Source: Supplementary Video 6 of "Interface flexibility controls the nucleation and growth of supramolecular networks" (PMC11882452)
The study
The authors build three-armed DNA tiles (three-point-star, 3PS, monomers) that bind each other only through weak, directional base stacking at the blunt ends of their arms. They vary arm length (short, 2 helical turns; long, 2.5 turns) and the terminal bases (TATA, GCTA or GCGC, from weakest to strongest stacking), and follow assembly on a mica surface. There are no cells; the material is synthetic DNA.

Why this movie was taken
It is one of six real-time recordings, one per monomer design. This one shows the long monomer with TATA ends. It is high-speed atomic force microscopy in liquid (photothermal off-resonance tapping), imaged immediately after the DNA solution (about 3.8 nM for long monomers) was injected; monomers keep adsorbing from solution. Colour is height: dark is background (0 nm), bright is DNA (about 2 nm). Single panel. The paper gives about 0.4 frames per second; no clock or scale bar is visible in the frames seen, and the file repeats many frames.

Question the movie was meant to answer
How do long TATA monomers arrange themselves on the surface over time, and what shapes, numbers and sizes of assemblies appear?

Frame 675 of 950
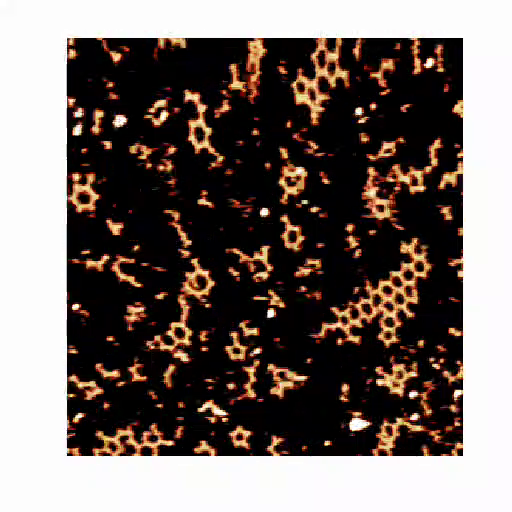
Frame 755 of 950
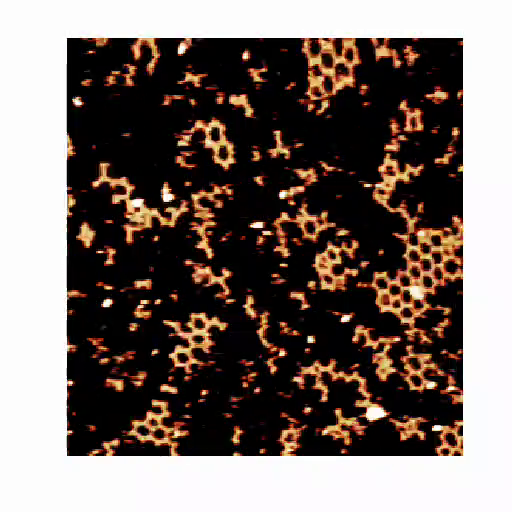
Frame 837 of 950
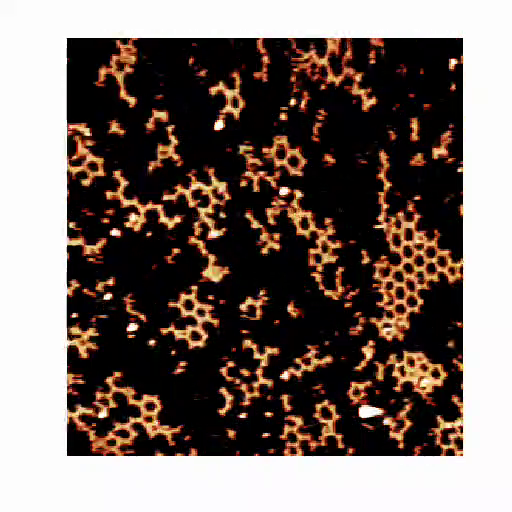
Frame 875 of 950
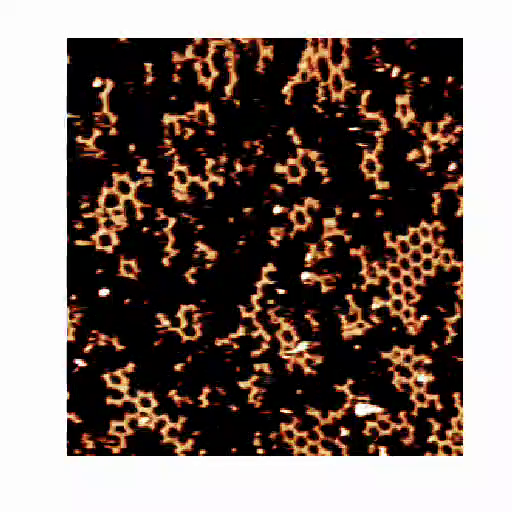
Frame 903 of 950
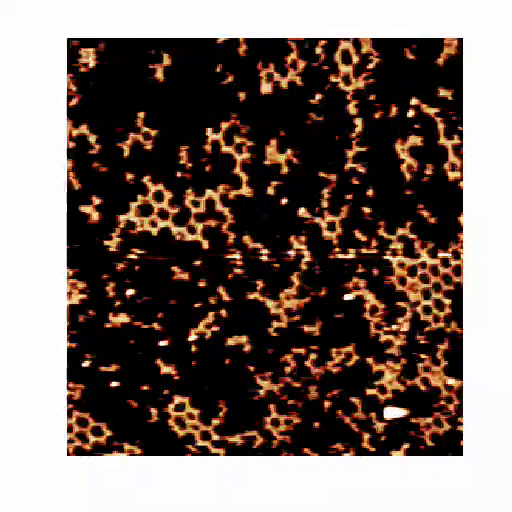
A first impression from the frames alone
A long-lived ring site keeps nearly the same offset from a stationary tall spot, even across a field shift. The close-ups show a small spot, taller than the network, just up and left of the central assembly from about 623. By 675-678 a lone closed ring lies just below and to its right. After the field shift near 755, a spot and a ring with nearly the same offset are still there, and the pair recurs at 759, 786, 813, 837, 840, 867, 875 and 894 while attached chains and neighbouring rings change. The notes credited this durability to ring closure. The pairing suggests another cause: a mica defect, an adsorbed particle or a misfolded tile may pin one member and repeatedly re-template the ring. Tile exchange within the ring would be invisible.

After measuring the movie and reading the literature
Long-lived DNA ring outlasts and ignores its spot
One small DNA ring stays at the same place on the mica for about two thirds of the movie, but the bright spot next to it arrives later, wanders and moves closer while the ring stays put, so the spot is unlikely to be what holds the ring.

Long TATA tiles bind through weak blunt-end stacking, so a solitary ring might be expected to come apart quickly. The first reader saw one ring keep its place beside a small tall spot and suggested that the spot, or a defect it marks, holds and rebuilds the ring.

The limits first. This is one ring and one spot, nothing was perturbed, and exchange of tiles inside the ring cannot be seen. Why the ring lasts is therefore untested.

The ring is real. With the field fixed to a large bright particle, a closed ring occupies one site in 169 of 180 kept frames from 543 to 901, with about 1 px scatter. Carried back across two earlier field shifts it is found in 123 of 123 frames from 297, though identity across the shifts is likely rather than certain. At 0.4 frames per second this is about 12 min.

The spot does not behave as claimed. It was beside the ring in only 1 of 21 kept frames from 543 to 583, when the ring was already there, and in nearly all later ones. It wanders: at 50 file frames its median squared displacement is 55 px2, against 1.7 for a truly pinned spot and 2.5 for the ring. Its vertical offset falls from about 30 to 11 px after 850 while the ring stays put. Their movements are uncorrelated (n = 107).

Other rings agree, with one caution. In the three other movies the longest-lived isolated rings span 138 to 174 frames, and none of these three has a persistent spot beside it. Over four movies, 33 of 40 long-lived isolated rings lack a spot present for more than half their life. Against this reading, 5 of 40 had an unusually persistent nearby spot where 2 are expected. That small excess leaves room for an occasional effect, not for a general one.

What remains is why this ring outlasts other isolated rings in its movie. The paper says nuclei diffuse less because they have more contact with mica, a sufficient explanation when added to closure. A hidden fixed tile is possible: after one displacement at 703-719 a ring was back at the same site with orientation within about 3 degrees. A slide and return would look the same, other rings are as immobile, and no vertex stands out as fixed.

The source figures for long TATA plot densities and island sizes, not single-ring lives, and the text says long tiles visibly form no stable nuclei. This ring modestly qualifies that statement. The spot hypothesis should be dropped for this pair.

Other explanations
1. Tall spot pins or re-templates this ring: about 5-8%. For: strands sometimes bridge spot and network (705, 735, 801); weak excess of 5 of 40. Against: order of appearance, mobility, uncorrelated motion.
2. Hidden pinned tile or mica defect in the ring: about 30-35%. For: about 1 px stationarity and return after 703-719 (n = 1 event) with nearly the same six-fold orientation (-10.6 degrees before, -7.7 after). Against: other isolated rings are equally immobile (lag-10 values 0.35-5.5 px2, this ring 1.7); no single vertex stands out (occupancy 0.96-0.99 all round); 703-719 may be a slide and return.
3. A second, dimmer blob at about (-29,+11) px, seen in the window averages: about 3%. Detected as a separate blob in only 58 of 180 frames (size cut-off and merging lower this), SD 2.7 and 2.3 px, so it is not shown to be a fixed mark.
4. Tracker hopping or a registration step error: about 10% for frames before 543; not for 543-901, where the anchor gives absolute coordinates.
5. Scan drift creating a false fixed site: excluded for 543-901 by a second pinned spot with SD 1.2 and 0.7 px.

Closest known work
Nearest: PMC11882452 (source, opened). Same: polygonal nuclei less mobile on mica; polygons break and re-form. Differs: no single ring followed; says no stable long-tile nuclei. PMC12058615 (opened, keyword passages): DNA origami on mica by HS-AFM; a triangle that desorbs is replaced at its lattice site. Differs: close-packed, no ring, no spot in the passages read. PMC9268156 and PMC4560778 (search abstracts only, not opened): mobile DNA origami lattices on lipid bilayers. What is left as new: the measured persistence of one isolated long TATA ring (169 of 180 frames secure, 292 of 303 likely), and similar long-lived isolated rings in the three other movies. Search was limited to openly licensed papers.

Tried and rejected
Spot as fixed landmark: rejected. Coupled motion: near zero. Rings enriched beside spots: two of five spots at or above the 90th percentile of random sites, three below the median; 5 of 40 long-lived rings at p of 0.05 or less, 2 expected, with only 20 shifted positions each: weak, not accepted. Unique persistent pixel in the ring: none. Dim blob as the fixed mark: 58 of 180 frames. Orientation match to the large island: site 8-17 degrees off, but scan distortion makes this weak. Scripts in checks printed nothing; rerun as checks. Lifetimes in other movies are limited by field jumps and a 7 px tolerance, so they are rough.

